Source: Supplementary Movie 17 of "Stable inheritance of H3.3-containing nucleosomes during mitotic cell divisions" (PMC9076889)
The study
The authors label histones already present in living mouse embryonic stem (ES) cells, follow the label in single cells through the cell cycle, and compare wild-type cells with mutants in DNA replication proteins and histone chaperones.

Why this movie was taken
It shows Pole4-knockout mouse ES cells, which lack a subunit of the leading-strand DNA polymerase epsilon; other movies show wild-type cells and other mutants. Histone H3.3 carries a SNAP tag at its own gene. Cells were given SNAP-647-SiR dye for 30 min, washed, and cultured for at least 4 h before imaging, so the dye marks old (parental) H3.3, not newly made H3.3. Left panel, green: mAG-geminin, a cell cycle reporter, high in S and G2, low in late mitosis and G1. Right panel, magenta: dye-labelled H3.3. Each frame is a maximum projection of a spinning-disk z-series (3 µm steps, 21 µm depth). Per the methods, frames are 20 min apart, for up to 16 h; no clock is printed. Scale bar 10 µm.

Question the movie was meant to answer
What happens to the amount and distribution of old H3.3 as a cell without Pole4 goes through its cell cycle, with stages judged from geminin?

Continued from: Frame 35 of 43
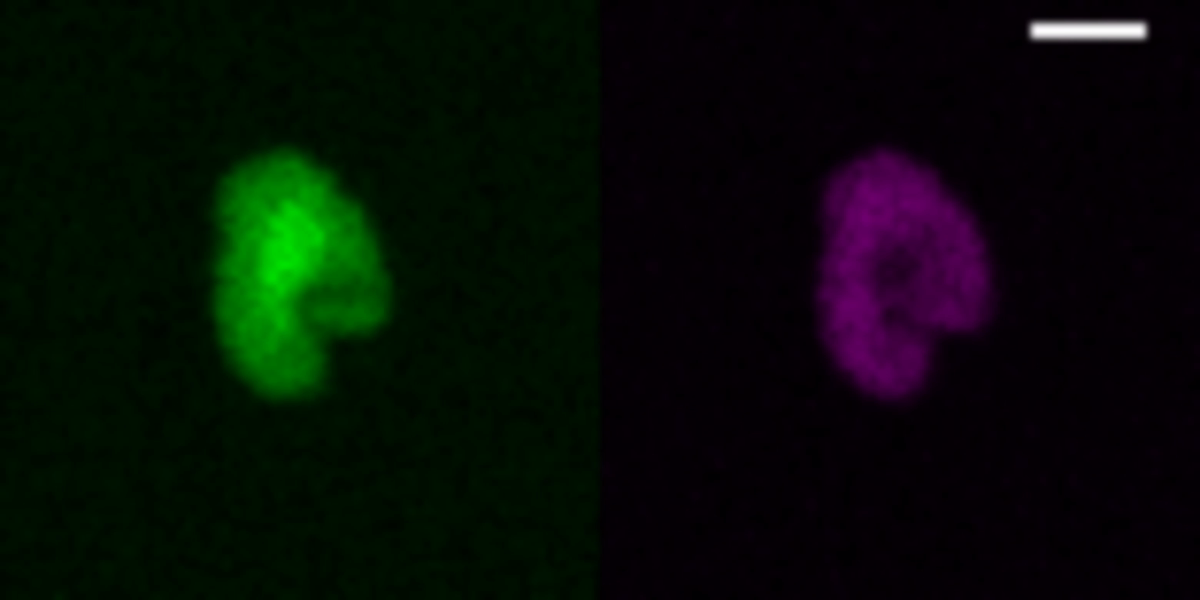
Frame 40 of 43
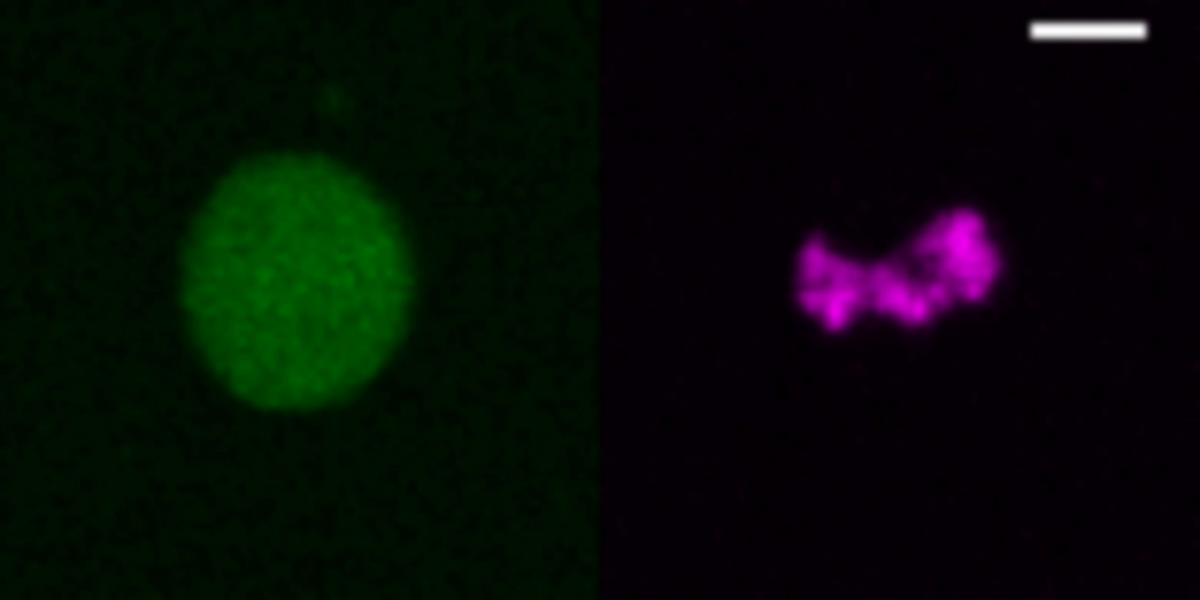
The cell has entered mitosis, nearly 12 h after geminin became detectable, so losing Pole4 did not stop it from reaching division. Over the last hour of interphase the nucleus swelled by roughly 15–25% in projected area and its H3.3 thinned in proportion, turning slightly coarser just before entry, perhaps as condensation began. Within the last 20 min its nuclear envelope broke down: geminin, confined to the nucleus before, now fills a rounded cell about 20 by 22 µm. Its dimming is probably mostly dilution into cytoplasm, though some APC/C-driven destruction cannot be excluded.

Old H3.3 has gathered into a bent, lumpy band about 18 µm long, with no separated sister sets, which fits prometaphase or an imperfectly aligned metaphase. Compaction explains its sharp brightening: summed over the band, the label is about what the interphase nucleus held, and newly made histone carries no dye. H3.3 shows no clear cytoplasmic haze, so the retained pool travels with the chromosomes. The brighter end probably holds more stacked chromosomes; it says nothing about which strand inherited old histones. The H3.3-poor area is gone, consistent with nucleolar disassembly.

The earlier cleft shallowed within 20 min, but a small notch remained at the same site until just before mitosis, so centrosome indentation is neither shown nor excluded.

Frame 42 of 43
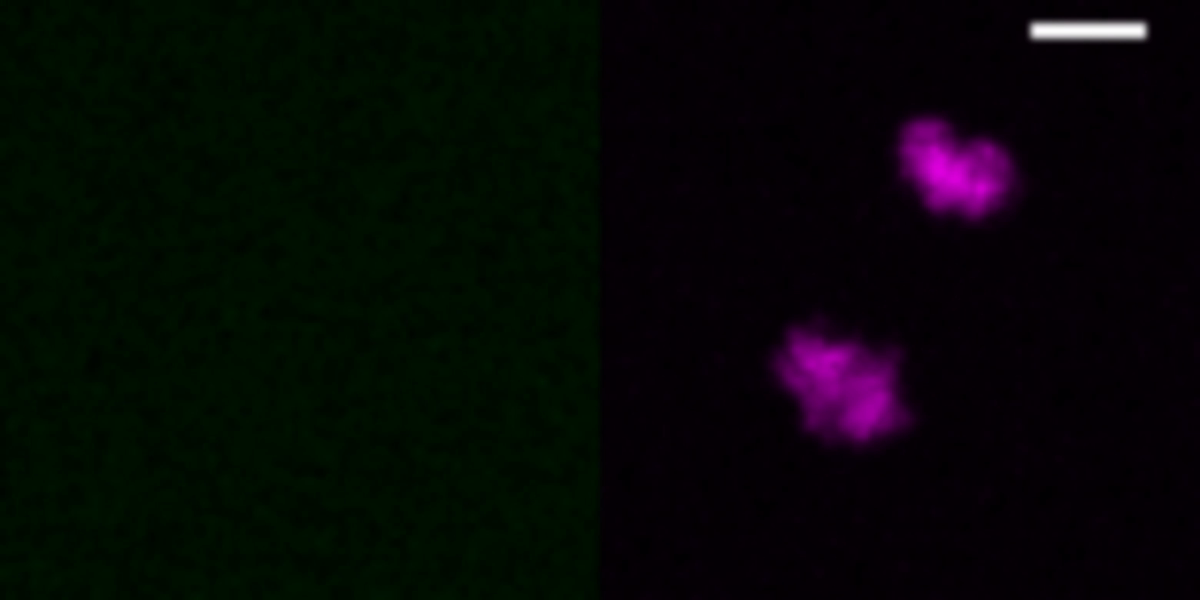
The cell has completed chromosome segregation and passed one chromosome set, with its old H3.3, to each daughter. Within 20 min the bent band straightened into a plate about 19 µm long, the metaphase arrangement; 20 min later two sister masses lie about 22 µm apart, separated roughly across the plate.

Geminin summed over the cell had already fallen by about 40% at metaphase although the cell's projected area had shrunk, so dilution no longer explains the fall. APC/C, probably activated by Cdc20 once the chromosomes attached, was likely already destroying it; now geminin is at background.

The sisters are lobed, softer-edged and dimmer than the plate, fitting halved label and early decondensation in telophase or early G1. One is smaller and brighter, the other broader and dimmer, but their summed H3.3 differs by only about 5%, and together they hold roughly what the mother held. Mitosis has thus split the old pool almost equally, with no clear loss. Even equal shares would not exclude strand bias: each chromatid mixes leading- and lagging-strand segments, because forks run both ways from many origins, averaging bias out. Cytokinesis cannot be judged, because geminin no longer outlines the cytoplasm.

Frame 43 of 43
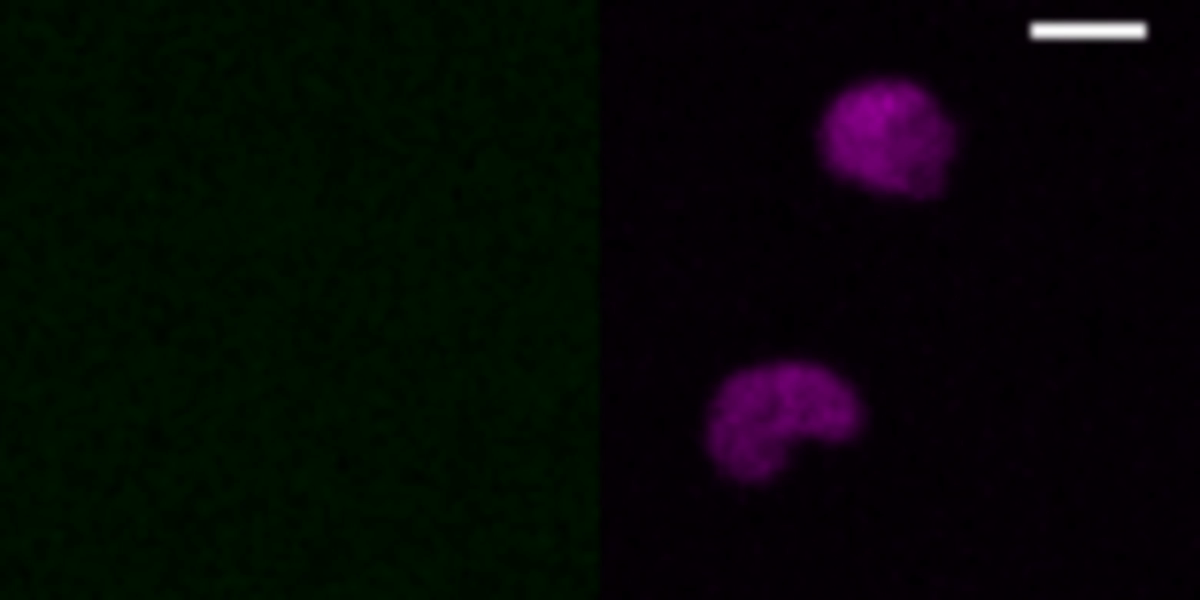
The two daughters have rebuilt interphase-like nuclei and are probably in early G1, so this Pole4-deficient cell has passed its remaining old H3.3 to a new generation. In 20 min the lobed chromosome masses became smooth-edged nuclei, about 12 by 10 µm and 14 by 10 µm, with finely mottled, dimmer H3.3. Chromatin decondensation and envelope re-formation probably spread the label, so this dimming need not mean loss. Geminin stays at background, as expected if APC/C-Cdh1 is now active.

The sisters have become more alike in H3.3 brightness, and their summed label differs by only about 10%, which fits roughly equal shares. One nucleus is kidney-shaped, with a notch facing broadly away from its sister, perhaps where the spindle pole had been, though the centrosome is unlabelled. The nuclei are now about 27 µm apart, some 5 µm farther than 20 min ago, so the daughters are separating.

Overall, the cell kept most of its old H3.3 through S phase and mitosis: the two daughters together hold roughly 85–95% of the projected label seen as geminin first appeared. A loss of about a tenth, through missing Pole4, turnover, bleaching or projection error, and any leading-lagging strand bias remain unresolved here.

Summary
Dye-labelled old H3.3 forms a fixed pool: replication mixes it with unlabelled new histone on duplicated DNA, then mitosis divides it. The tracked Pole4-deficient cell began without detectable geminin, fitting G1. Geminin became recognisable at about 1 h 20 min (frame 5) and was clear by 2 h 40 min. Its summed signal then rose almost without a break until shortly before mitosis, probably because APC/C-Cdh1 stayed off through S and G2. Old H3.3 stayed in chromatin and slowly dimmed, mainly as the nucleus enlarged, while the nucleus crawled, stretched and, by 11 h 20 min, folded into a kidney shape. Chromosomes had condensed and the nuclear envelope had broken down by 13 h, and a metaphase plate formed by 13 h 20 min as geminin fell. Sister masses were apart by 13 h 40 min. By 14 h two smooth, geminin-negative nuclei carried similar amounts of H3.3, fitting early G1. Pole4 was therefore not essential for this cell to finish a cycle.

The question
Largely answered for this cell. From first geminin to just before mitosis (frames 5–39), H3.3 brightness per area fell by about a third while projected nuclear area grew by about a third; the summed projected label fell only about 10–13%. The two daughters together still held roughly 85–95% of the starting signal (frames 42–43), and division split it to within about 5–10%. The same sum halves cleanly per nucleus at division, so a large loss would have shown. The paper's wild-type cell behaves alike: its nucleus also enlarges and dims, with a summed loss of about 9% before mitosis. The single Mcm2-2A and Mcm2-2A + Pole4-knockout cells lose about 17% and 13%. With one cell each and maximum projections, these differences are not meaningful. Label stays throughout chromatin outside probable nucleoli and travels with mitotic chromosomes (frames 40–41). The movie cannot show leading-lagging strand bias, so recycling to the wrong strand remains possible.

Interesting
First, geminin was detectable for nearly 12 h before mitosis, and the wild-type cell takes about as long, so this interval gives no sign that Pole4 loss slows the cycle. A median cycle of 16 h has been measured in another mouse ES reporter line (PMC4320234). Pole4 loss does destabilise polymerase epsilon and cause replication stress, yet forks in Pole4-null fibroblasts were modestly faster, not slower (PMC5972231). Compensation could hide a defect in one cell; time S phase with PCNA foci in many cells of both genotypes.

Second, the nucleus repeatedly notched and refolded, and one daughter was notched within 20 min of telophase. Bent or notched nuclei also occur in the wild-type and Mcm2-2A cells, so this is probably ordinary ES cell behaviour and not due to Pole4 loss. Actomyosin or centrosomal force acting on a soft nucleus is plausible. Image lamin, actin and centrosomes, with and without myosin inhibition.

Third, the first two neighbours differed about twofold in summed old H3.3 over similar nuclear areas, the same step that division produced later. One extra division since labelling fits; H3.3 expression or dye uptake could also do it, so confidence is moderate at best. Measure summed three-dimensional label in cells tracked from the pulse, alongside a total-H3.3 signal.

